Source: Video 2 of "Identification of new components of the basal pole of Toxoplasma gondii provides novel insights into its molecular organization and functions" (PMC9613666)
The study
The authors look for new proteins of the basal complex, a cytoskeletal structure at the rear end of the Toxoplasma gondii tachyzoite, and test what they do in the parasite's cycle of growth, exit and movement.

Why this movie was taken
It follows natural (not induced) egress from human U2OS cells and the movement after it. The parasites are BCC1-mAID-3HA/MyoJ-2Ty: the basal complex protein BCC1 carries a degron, so auxin (IAA) depletes it. Here they had auxin for 48 h; Movie 1 is the untreated counterpart. Single greyscale panel, apparently transmitted light, with no fluorescent marker; 60x objective. The stated recording is 1 image/s over 20 min; the printed counter runs from 00 to 1083, with no unit shown but probably seconds. Scale bar 10 µm.

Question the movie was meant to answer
How do parasites depleted of BCC1 leave the host cell and move afterwards, compared with untreated ones?

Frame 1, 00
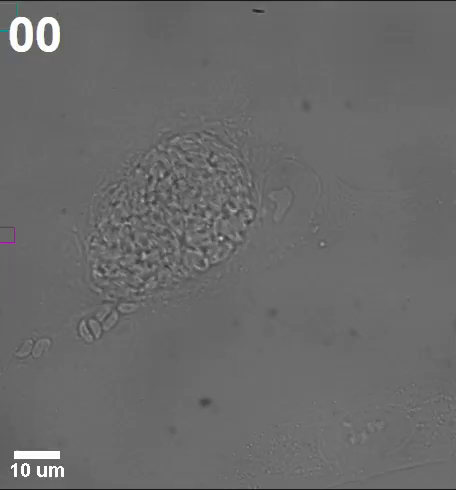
A Toxoplasma-infected U2OS cell is close to the end of a lytic cycle: tachyzoites have multiplied inside a parasitophorous vacuole until the vacuole, roughly 45 to 50 µm long and 30 µm wide, fills much of the cell. The host nucleus, with its prominent nucleolus, lies beside the vacuole, probably pushed there. From other work, tachyzoites divide by endodyogeny, two daughters budding inside each mother. The basal complex, with myosin J, constricts as the daughters are completed, and daughters usually stay joined at their rear ends, which orders them into rosettes and synchronises division. BCC1 brings myosin J and centrin 2 to this complex, and its loss leaves a wider rear end without stopping growth (PMC9360017); parasites lacking myosin J form no ordered rosettes and appear unconnected to the residual body (PMC5477499). At egress, rising calcium triggers release of perforin-like proteins and switches on actin-myosin gliding, so parasites break the vacuole and drive out apical end first. Auxin should have removed BCC1 here, testing whether the rear of the cell contributes to that exit and gliding.

For now the parasites remain confined. They pack the vacuole without rosettes that I can make out, but crowding alone disrupts rosettes in large normal vacuoles, so I would not assign this to BCC1 loss. Next to the vacuole, a few plump tachyzoites, mostly side by side in pairs, look like small vacuoles after one division, probably from later invasions. One still frame cannot show whether egress signalling has begun.

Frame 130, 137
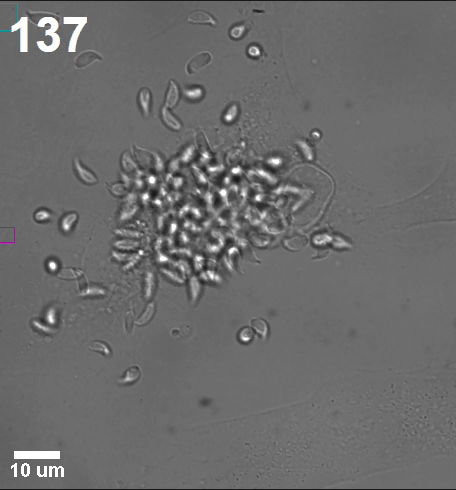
The parasites have switched from growth to egress, and the large vacuole gave way in one burst. The paired tachyzoites beside it left first: one tips up at about clock 21, and by about 46 those still visible, all but one, are motile crescents a few micrometres away while the vacuole still holds. The last one, which sat still where its pair had been, moves off only by about 53. A parasite pushes up at the vacuole's edge from about 45, the first escape it at 51 to 53, and by about 64 its smooth boundary is gone, with ten or more cells clear of the mass by 68. Pairs leaving too shows that exit did not require a full vacuole; a shared trigger, such as host damage, is possible. Rupture within some 20 counter units fits calcium-driven perforin release plus gliding, though neither is visible directly.

Before rupture, parasites near the vacuole edge form a radiating fan, so some rosette-like order exists despite the treatment.

The host cell has collapsed, leaving its nucleus sharply outlined among granular remnants. Single parasites now dot the surroundings, so BCC1-depleted cells, if auxin worked, can exit and move. Two of these singles, at first a few micrometres apart, touch from about 130 and become a pair, a contact made after egress. Many others still crowd the site after 70 units; in the untreated movie the site is just as crowded this long after rupture, so early crowding is no sign of BCC1 loss.

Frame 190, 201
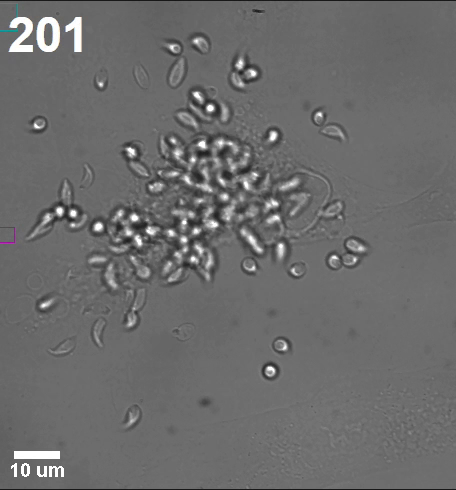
The freed parasites are active, but they disperse slowly and often in groups. The central mass holds until about clock 171, then changes shape quickly: a cleft opens between 184 and 192, and by 201 two lobes with host debris between them are in touch again along one side. Parasites at the lobe edges point outward, consistent with gliding motors pulling small groups apart. These groups could be siblings still joined at their rear ends, or cells held by host remnants or sticky surfaces.

Contacts also form or reorder outside: several parasites make a star at 174 to 181 that is already rearranged by 192. A chance meeting could do this, so it is not proof of persisting rear-end links. The pair that formed at about 130 stays close, moving about 6 µm while its members switch between crescents and round, end-on profiles, and opening to about 5 µm at 194. Such reorientation probably reflects tilting or upright twirling, which turns motor activity into little travel. Upright cells also occur in the untreated movie, but there fewer of the outlying cells stand this way.

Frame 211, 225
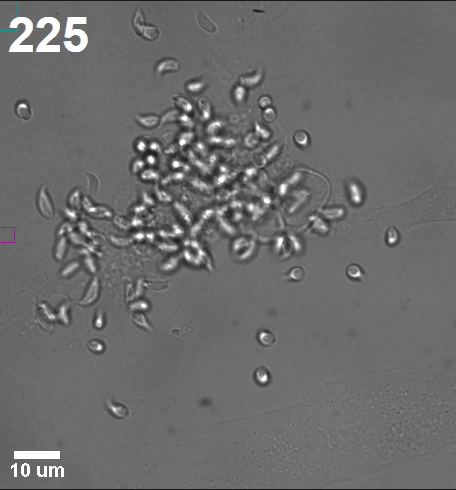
The egressed parasites can glide, but only some travel; most turn and trade neighbours. Beside the host nucleus a trio breaks into separate cells by about clock 209, so contacts there were not permanent. One of its members then crosses about 12 µm between 207 and 214, passing the nuclear rim, and a neighbour that detached from that rim covers about 11 µm between 203 and 218. If the counter is in seconds, these are about 1.8 and 0.8 µm/s, within or near the usual 1 to 3 µm/s for gliding.

Others hardly get away. The detached pair, still flipping between round and crescent profiles, drifts to about 8 µm apart, arguing against a stiff rear-end link between them. Two outlying single parasites end only about 3 to 4 µm from where they began, a net 0.2 µm/s or less, although circling would hide distance. Upright twirling or poor adhesion could explain this; BCC1 loss is only one possible cause.

Other contacts form: several upright cells gather on the flank of the main mass by 225, and a cluster builds up farther out on that side. The lobes seen at 201 are therefore reshuffling as well as separating. The host nucleus's outline persists, with parasites pressed around its rim.

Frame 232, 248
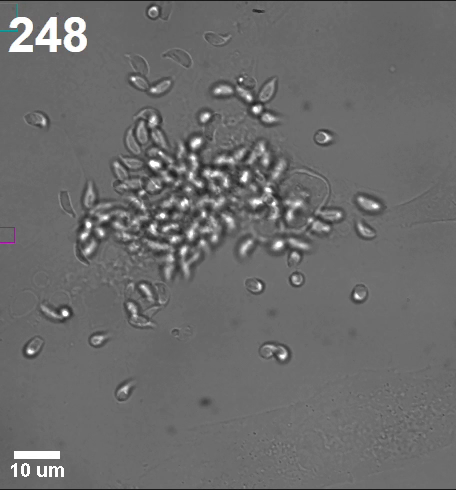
The parasites still have working gliding motors, but bursts of travel mostly bring them back into contact instead of carrying them away. The clearest case is the detached pair: one member crosses about 6 to 7 µm between clock 225 and 229, reaching its partner at roughly 1.6 µm/s if the counter is in seconds. That is normal gliding speed. The pair then stays in contact to 248 while its members roll between crescent and round profiles. Because these two cells were apart before they first touched and came apart again since, adhesion that can be remade explains them better than a link left from division.

The clumps also rejoin: the side cluster shrinks into the main mass between 244 and 248, baring granular host debris. Farther out, two small groups meet to form a cluster of about six. The upright cells on the flank give way to a fan of flat crescents. Two parasites at the nuclear rim barely move, perhaps stuck to host remnants. Untreated parasites also stay clustered at this time, so clustering alone does not point to BCC1 loss.

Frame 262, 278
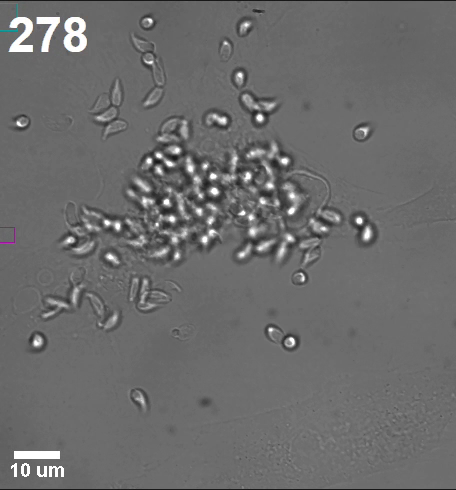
The parasites are leaving the mass in small groups while some single cells glide back, so little dispersal results. On the flank where the flat crescents fanned out, cells string outward by clock 263, and a group of about four stands free by 278. The trio beyond it becomes a chain touching largely end to end. Retained rear-end links, tip adhesion or trailing could all produce such strings; I cannot tell apical from basal ends here.

The returns look motor-driven: one outlier covers about 10 µm between 253 and 263, roughly 1 µm/s if the counter is in seconds, drawing up to the mass beside the host nucleus. Two other single cells beyond the nucleus meet and line up with the parasites on its rim. By contrast, another outlier on that side drifts about 10 µm outward over the whole interval.

The cluster of six breaks up again, but the detached pair stays in contact while reorienting, favouring adhesion or a flexible tether over a passing encounter. None of this isolates a BCC1 effect.

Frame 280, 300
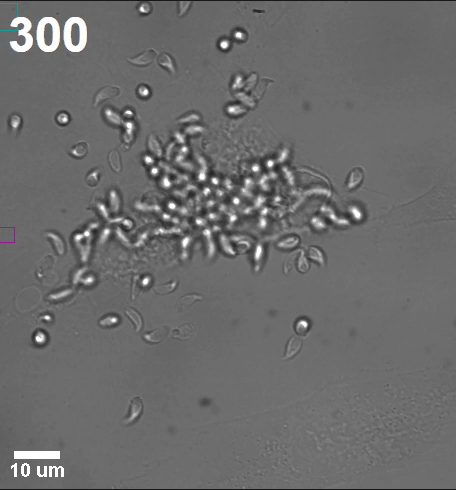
The parasites keep gliding and pivoting, and their contacts now look partly pole-specific. The free group of four opens into a star by clock 283, and three of its cells stay joined by one end at a common point until 296, swinging like spokes before folding into a compact clump at 300. A shared rear link or residual body could do this, as could sticky apical tips; I cannot tell the poles apart. Other work links loss of myosin J to lost rear connections, so rear links here would be informative about BCC1 depletion if confirmed.

The detached pair also swivels without separating, which again suggests a flexible attachment. Elsewhere contacts change: the chained trio comes apart, a doublet appears to join neighbours to form a cluster of about five, and the cells clustered on the opposite flank loosen into singles. One far outlier moves about 10 µm, roughly 0.5 µm/s if the counter is in seconds. Parasites vacate host debris on two sides, though the central mass persists.

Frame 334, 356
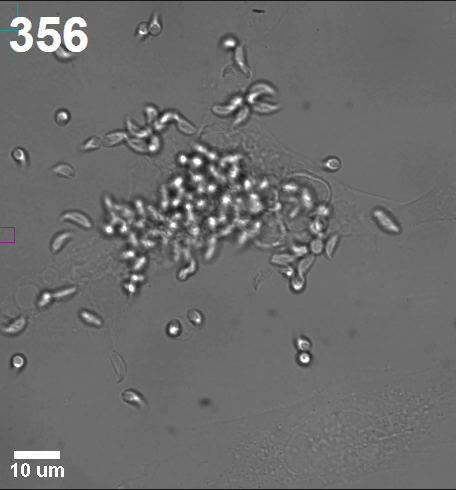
The parasites keep gliding, but many behave as if anchored at one end, so motor force swings them more than it carries them away. A free clump of about five opens into a star by clock 317, shows mostly upright, end-on cells at 328, then spreads from a common point again at 347 to 356. Its repeated return makes a flexible, point-like attachment more likely than chance contact, though a residual body, rear links and sticky tips all remain possible. The detached pair also survives repeated flips.

Single cells reveal other ways to move without dispersing. One far outlier glides round a loop roughly 5 µm across and ends near its start, consistent with circular gliding; another stays mostly upright in place, as in twirling. Meanwhile, the side clump merges into the central mass by about 347, and another flank grows a branching string of parasites. Poor dispersal thus reflects attachment and turning as well as slow gliding; a BCC1 effect remains unproven.

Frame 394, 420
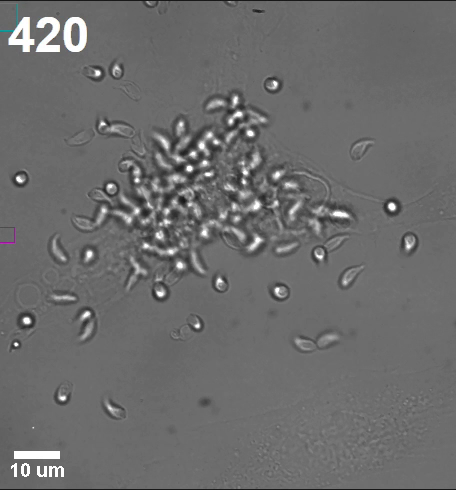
The parasites keep moving between neighbours, and outlying groups are drawn back while the central mass loosens, so reshuffling still outpaces dispersal. The branching string rounds into a rosette-like cluster by clock 369 and is absorbed into the mass by about 390. The star group, which I described as free, stretches at 369 into a chain reaching the mass, then contracts into a knot at its edge. A shared rear attachment could explain its cohesion, but this change of shape requires flexible or remade contacts.

Meanwhile, gaps open within the mass and bare granular host debris by 412 to 420. The clump beside the host nucleus sheds single parasites, several of which now lie a few micrometres away, so release does continue.

One pair away from the mass stays in or near contact while both cells turn from upright to flat, upright and flat again, ending end to end, which suggests mechanical coupling. A Y-shaped group hardly moves after 369, perhaps anchored to host remnants. Neither behaviour identifies a BCC1 effect.

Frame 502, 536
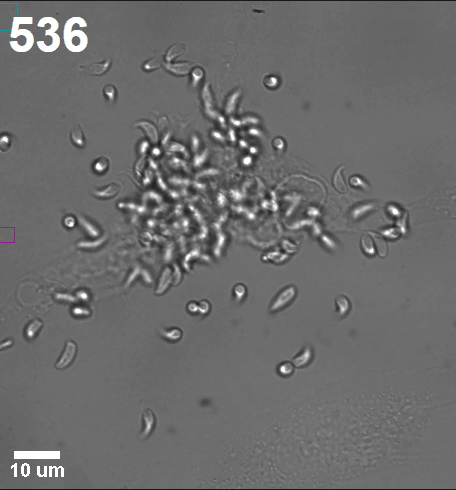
The parasites still release along the edges, most clearly beside the host nucleus, while the central mass persists. From about clock 481, cells leave the nuclear rim as a short string. By 536 a loose group stands 10 to 15 µm beyond the nucleus, probably joined by outliers already there. Even these departing parasites settle in contact again.

Well away from the mass, a pair and two single parasites come together between 490 and 498, and by 507 to 516 the four radiate from a common point as a star. By 524 one of them links to the tip of a neighbouring lobe of the mass, and by 536 the rest form a loose, changing cluster. This star was assembled after egress from cells that had been apart, which favours sticky tips or chance contact, so star shapes alone are weaker evidence for retained rear links than I suggested.

That lobe nearly detaches by 498, then stays connected. The Y-shaped group opens into a V without moving away, consistent with anchorage. One outlier stays upright throughout, either twirling or stalled, and the end-to-end pair stays close through repeated flips. None of this isolates a BCC1 effect.

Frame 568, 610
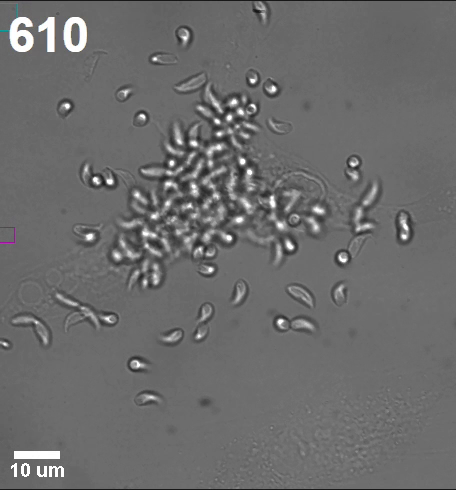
Dispersal remains local, with the parasites again making and breaking contacts around the central mass. The star comes apart by about clock 560: two of its cells are drawn onto the lobe of the mass and two drift off as singles, so those contacts were temporary. Below the mass, two outlying cells touch at 571, stand about 5 µm apart centre to centre from 584 to 600, and touch again end to end at about 611. Contacts that part and re-form like this need not be inherited from division; sticky tips or chance meetings suffice.

A more persistent pair moves about 8 µm together while its members reorient, so contact need not stop gliding. Beyond the host nucleus, the departing group rearranges into a chain with little further advance.

Within the mass, many cells look upright at 549 and elongated by 562, as the motors tilt cells in place. Its partly separate lobe becomes an arch and then rejoins, while parasites on the opposite side spread over host debris. Motility is clearly preserved, but adhesion and BCC1 loss cannot be separated here.

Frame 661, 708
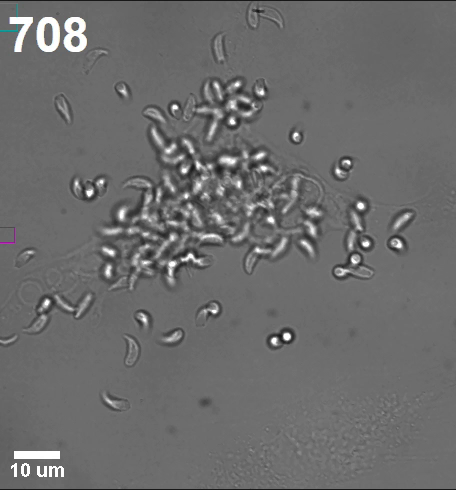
The parasites now split off one lobe of the mass as a group, and its cohesion seems to come from contacts they keep making and remaking. The lobe fans out at clock 625 and thins to a neck by 642. By 659 it stands apart, with granular host debris bared in the gap. By 674 elongated cells laid nearly end to end bridge that gap again, yet the bridge is gone by 691, leaving a rosette-like group of roughly ten cells radiating from a common centre. Retained rear links or a residual body could hold that centre, but contacts made this quickly also suit sticky tips.

A string of parasites likewise reaches from the mass by about 678 toward a small, separate group lying on host remnants, then breaks up. Cells come and go around that group, but one rod-like member has kept almost the same place, consistent with a cell anchored to the remnants. Two outlying pairs remain close through repeated flips, and the chain beyond the nucleus hardly advances. So the parasites remain motile, but few travel far; untreated parasites likewise remain mostly around their host at this time, so that alone is not evidence of a BCC1 effect.

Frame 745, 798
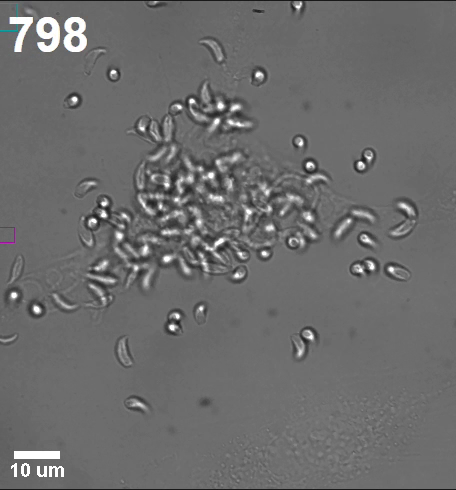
The parasites keep their motors running, but the detached rosette-like group shows how strongly a shared attachment can hold them back. It fans out at clock 723, becomes a compact star at 738, briefly touches a string of neighbours around 753, and still radiates from a centre at 798, within a few micrometres of its start. That persistence favours a durable hub over passing contacts. Retained rear links, a residual body or sticky tips could each supply it, since the poles remain unidentified.

Other contacts yield. The chain beyond the host nucleus breaks into pairs and singles, some a few micrometres farther out. The small group on host remnants away from the mass loosens, and two of the cells on that side stand upright and apart by 798, although its rod-like member is still in place at about 781, so anchorage holds single cells rather than the whole group. By contrast, the pair below the mass repeatedly flips, yet shifts about 5 µm without parting.

Some outliers remain upright, twirling or stalled. The central mass persists; whether BCC1 depletion stabilises these contacts is unresolved.

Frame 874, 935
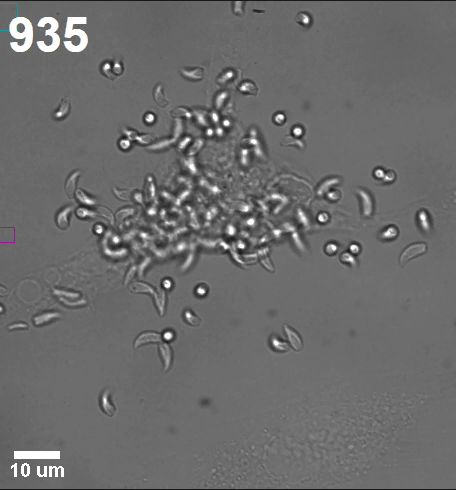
The long-lived rosette-like group now gives up its separate form, which weakens my case for a durable hub. It loosens at about clock 847 but radiates as a star again from 860 to 885, and only then do elongated cells link it to the mass, from about 889 to 932. At 935 several upright cells remain at its old centre, while others string outward, so some attachment there may persist.

Below the mass, a single crescent and a close pair start about 12 µm apart. The pair, drifting as it reorients, closes most of the gap, and between 915 and 927 the three meet, making a three-cell spoked group by 935. Such a star needs no shared division history; sticky poles or chance contact suffice. The other outlying pair opens slightly at 913 and is close again at 935, so its attachment is flexible or remade.

Parasites beyond the host nucleus rearrange and spread only a few micrometres, while others bare more granular host debris. Motility has lasted, but dispersal stays poor; a BCC1 effect remains unproven.

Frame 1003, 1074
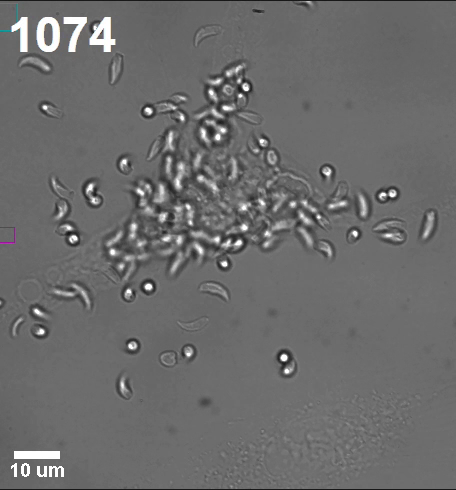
The parasites keep rebuilding groups, which favours flexible or renewable attachments over one fixed rear-end hub. The former rosette, which I thought was giving up its form, radiates again as a star at clock 959 to 982. It then draws out into a column by 1006, and by 1074 its cells form two compact, adjoining clusters. A surviving residual body or rear links could hold parts together, but sticky tips must still be considered.

The three-cell spoked group proves temporary: its cells part between 974 and 997, and one ends about 10 µm from the nearest of the others. One of the remaining two flattens and rounds up from about 1009 and then stays put, apparently a cell that has stopped moving. The outlying pair stays together through repeated flips, shifting some 4 µm, while beyond the nucleus two cells now lie side by side. Some single crescents have spread well clear of the mass, and more host debris is bare.

Thus BCC1-depleted parasites, if auxin worked, exit and stay motile for over 900 counter units, yet most remain near the lysed host. So do the untreated ones in their movie, which argues against BCC1 loss as the cause of poor dispersal. The untreated outliers differ in another way: they more often lie flat and keep their place.

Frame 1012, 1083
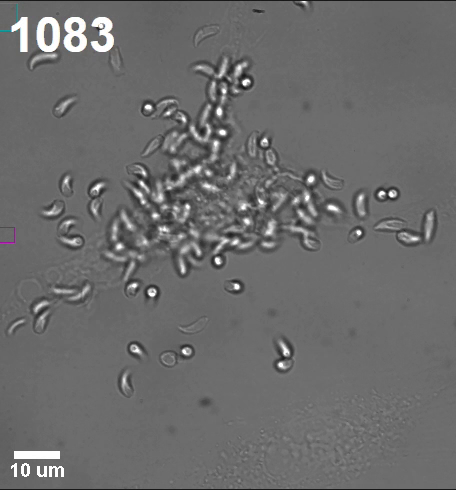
The parasites are still motile as the recording ends, and contacts keep changing within seconds if the counter is in seconds. The two compact clusters from the former rosette open from about clock 1077 and by 1083 form a branching string reaching the mass. Cells sliding and tilting against neighbours at flexible contacts could do this; a rigid common hub could not.

Beyond the host nucleus, the side-by-side pair separates: one member shifts about 4 µm and meets a third cell end to end, so that contact was brief. One of two upright cells there tilts at 1079 and is upright again by 1081, consistent with a working motor in a cell that stays put. The other outlying pair reorients without parting.

A crescent below the mass covers about 4 to 5 µm while turning end-on, yet a rounded cell and two flat crescents barely move, perhaps stuck or inactive. Active but local motility is the final state; its link to BCC1 loss remains unproven without the untreated movie.

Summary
Toxoplasma tachyzoites multiply inside a host vacuole until calcium signalling, known from other work, triggers perforin release and gliding; the parasites then break out and disperse. Here, BCC1-depleted parasites (if auxin worked) packed a vacuole about 45 to 50 µm long and 30 µm wide at clock 00. Paired tachyzoites beside it began leaving at about 21, and all those visible but one were motile by about 46. The first parasites escaped the large vacuole at 51 to 53, its boundary was gone by about 64, and the host cell collapsed to a nuclear outline and granular debris.

Afterwards the parasites glided, circled, tilted and flipped to the end of the recording, some at about 1 to 1.8 µm/s if the counter is in seconds. Yet most stayed near the lysed host, regrouping into stars, strings and clumps. One lobe stood apart by 659, made a rosette-like group at 691 and a star again at 860 to 885, joined the mass from about 889, radiated once more at 959 to 982 and opened into a string at 1083. Several stars and pairs were assembled after egress from cells that had been apart, so contacts were mostly flexible or remade, with links left from division still possible in some groups.

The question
The movie answers partly. BCC1-depleted parasites can leave naturally: clocks 00 to 68 show intact vacuole, exit of the pairs, then rupture. They also move afterwards: bursts at 203 to 218, 225 to 229 and 253 to 263, a loop by 356, and reorienting cells up to 1083 show working gliding motors.

In Movie 1, taken as the untreated counterpart by file order, the vacuole also bursts within tens of counter units and a mass also persists around the host nucleus to the end, with a similar share of the parasite area in the main mass. Poor dispersal is therefore not specific to BCC1 loss. The outlying parasites do look different: in sampled frames about four in ten isolated treated cells stood upright against about two in ten untreated, and about a quarter of treated cells kept their place and posture over some 32 counter units against two fifths of untreated, many of which lay flat and still. This could mean weaker or more rear-end attachment to the surface after BCC1 loss, but it is one field per condition, with different focus and contrast. Confirmed depletion and repeats are needed.

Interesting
The paired tachyzoites began leaving before the large vacuole broke, so exit did not depend on vacuole size. A shared cue, such as host damage or a signal from the large vacuole, could synchronise them. The order is fairly certain, the cause speculative. Calcium reporters in parasites and a dye for host permeability would show which changes first.

One outlying pair stayed together through repeated flips, from about 229 to 1083, apart from small openings. Its two cells were separate singles before first touching at about 130, and they parted to about 8 µm at 225, so adhesion made after egress is likelier than a link left from division. I am fairly sure of this history, unsure of what holds them. Apical and basal markers, a membrane label and laser cutting would test it.

Upright, turning cells are common here and flat, still ones are common without auxin. Twirling parasites stand on their posterior end (PMC3906025), so a wider basal end, as reported after BCC1 loss (PMC9360017), might change how the rear grips the surface; confidence is low. Counting upright, flat and gliding parasites in many fields, with a basal marker and with wild-type parasites given auxin, would test it.

